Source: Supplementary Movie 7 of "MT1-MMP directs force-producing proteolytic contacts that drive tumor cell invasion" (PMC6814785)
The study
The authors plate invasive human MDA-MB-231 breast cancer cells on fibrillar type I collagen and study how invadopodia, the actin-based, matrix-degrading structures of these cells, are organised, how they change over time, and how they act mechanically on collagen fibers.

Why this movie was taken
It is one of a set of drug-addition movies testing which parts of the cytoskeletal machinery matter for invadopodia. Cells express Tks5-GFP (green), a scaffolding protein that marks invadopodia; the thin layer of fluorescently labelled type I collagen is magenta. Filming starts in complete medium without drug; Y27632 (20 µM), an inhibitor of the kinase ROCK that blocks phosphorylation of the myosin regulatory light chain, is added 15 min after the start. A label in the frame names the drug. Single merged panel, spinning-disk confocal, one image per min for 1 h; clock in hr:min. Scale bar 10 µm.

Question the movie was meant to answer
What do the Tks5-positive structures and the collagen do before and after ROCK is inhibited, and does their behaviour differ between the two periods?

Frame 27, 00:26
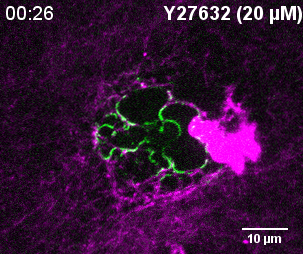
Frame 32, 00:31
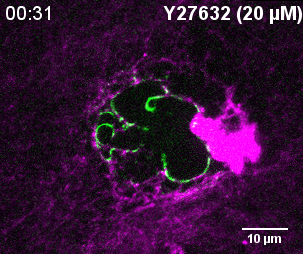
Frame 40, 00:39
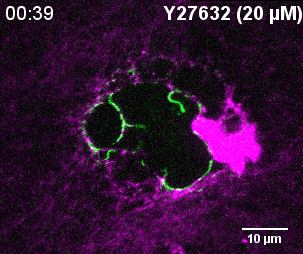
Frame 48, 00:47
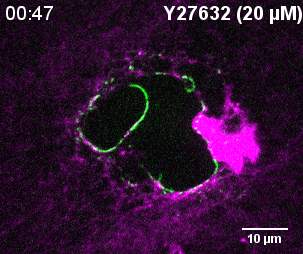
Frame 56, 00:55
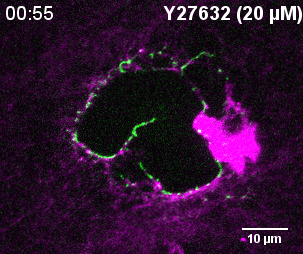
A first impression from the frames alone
The smaller compartment inflates into the larger one, and the partition bulges toward open space. Seen: from 00:32 to 00:48 the left ring grows into a long compartment. Its inner wall, with Tks5 and collagen, stays convex toward the already cleared space and moves several micrometres, more than the outer collagen border. If both sides of the wall pushed equally, it should stay straighter. Inference: the pushing is one-sided, so invadopodial actin may be polarized across a shared fiber, or the compartment may carry its own outward force. Loss of the tether at 00:40-00:42 and an intrinsically curved fiber are alternatives. The persistent direction is not explained by Tks5 position alone, since the partition appears as one line.

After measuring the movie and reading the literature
Shared collagen wall flips as invadopodium changes sides
In one cell, a collagen strand between two cleared holes bulged away from the side carrying the invadopodium marker, and when the bulge reversed, the marker was found on the other side of the same strand.

What cannot be shown comes first: cause. There is no actin or membrane label, frames are a minute apart, and frame-to-frame changes in bending and Tks5 position correlate only weakly (r -0.13 to -0.23 in three walls).

Under this cell, collagen is cleared into holes separated by strands lined with Tks5. The first reader noticed a small left-hand hole expanding into the large cleared space. That is real: it grows from 44 to 166 um2 in 16 min, its inner edge moving 6.8 um and its outer edge 3.1 um, though the wall's ends also slide and reattach.

Two parts of the account fail. The wall was not always convex toward open space: its upper half first bulged left (-0.23/um), flattened around frames 33-37, and bulged right from frame 38 (+0.20/um). And Tks5 position does inform the direction: it lies about 0.1 um inside the expanding hole on both opposite walls, which excludes a simple colour shift.

The stronger result is the reversal, in one wall. While the strand bulged left, Tks5 lay on its right; afterwards on its left. Raw offsets go from +0.11 to +0.15 um, through zero, to -0.13 um. The flip holds in 24 of 25 colour corrections, is absent from a synthetic null, and a wall that did not invert kept its side. Before the swap a second Tks5 peak lies 0.6 um to the left. I infer a handover between neighbouring holes, perhaps helped by merger of the top hole with the main space.

Elsewhere the support is narrower. Raw Tks5 is on the concave face in 28/30, 22/27 and 24/25 frames of three measured walls. In untreated Movie 1 a wall inverts as Tks5 becomes one-sided, but a change of side holds in only 12 of 25 colour corrections; with blebbistatin a near-flat wall simply bulges (0 of 25). After CK-666 no inversion was seen on 16 frames, and the bleach-corrected largest hole barely changed until frame 46, rising later. GM6001 walls were not measured.

The paper already establishes the principle: Tks5 and actin on the concave side push outward. Supplementary Fig. 7c shows this very cell, but its four time points skip the reversal. What is left as new is a shared strand whose bend and Tks5 side both reverse in time, which I did not find in print. It is worth testing because the published model gives no force on a straight fiber.

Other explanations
1. Loss of the T-strand tether. For: the sweep speeds up at frames 41-42 as the strand fades, gone by about 46. Against: reversal had begun by frame 38 with it attached; it points toward the OPEN side, so its pull would aid the bulge. Main cause about 10%; change in an end anchor as contributor about 50%.
2. Intrinsically curved fiber. Against: the strand takes both signs of curvature within 20 min. About 5%.
3. Merger of the top compartment with the main hole removes the opposing push. For: it precedes reversal by a few min (frames 31-33). Compatible with the handover. About 40% as contributor.
4. Bulging of the cell body inside the compartment, with Tks5 merely following curvature. For: membrane is not imaged; frame-to-frame coupling is weak. Against: growth nearly stops after CK-666. About 15%.
5. Optical artefact (colour shift, background, z-stack). Against, main wall: 24 of 25 colour corrections, synthetic null, non-reversing wall. About 7% there; for a side change in Movie 1, about 50%.
6. ROCK-inhibitor effect. Against: a wall inverts in untreated Movie 1. About 3%.

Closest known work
Nearest, opened: PMC6814785 (source paper). Same: Tks5, Arp2/3 and actin on the concave face, outward push, CK-666 sensitivity. Left as new: over time, one shared strand inverts and its Tks5 is then on the other face (1 wall robustly, 1 more suggestive). 
PMC7480108 (opened by keyword): TKS5/FGD1/CDC42 invadopodia on collagen, repeats the curvature-force idea; no side change in passages returned. 
Title/abstract only: PMC8185649 (WAVE complex at saddle curvature), PMC12864879 (curvature-initiated Cdc42-FBP17-N-WASP nucleation), PMC7938217 (Arp2/3 and load, review), PMC8786978 (model of invadopodia in a fiber network): related ideas, different systems.

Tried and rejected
First differences and detrending: r = -0.18/-0.23/-0.13 and -0.39/-0.84/-0.51 (main, Movie 1, Movie 8), so close coupling is not shown. Lag analysis: flat, no order claimed. Colour grid: side change fails in 13 of 25 settings for Movie 1, 25 of 25 for Movie 8. Whole-cell colour-shift estimates differed by region, hence raw values and the grid. In Movie 1 Tks5 was broader on the minus side from the start. An uncorrected two-channel hole measure showed apparent growth under CK-666 (956 to 13496 px); collagen brightness there falls 19.9 to 7.7, and after correction the largest hole is 1144 to 1220 px in frames 16-41, with a late rise to 1888 at frame 61, so the late part is uncertain. One-structure translocation is less favoured but not excluded. Late control-arc offsets (41-49) merge with the rim bundle and are unused.

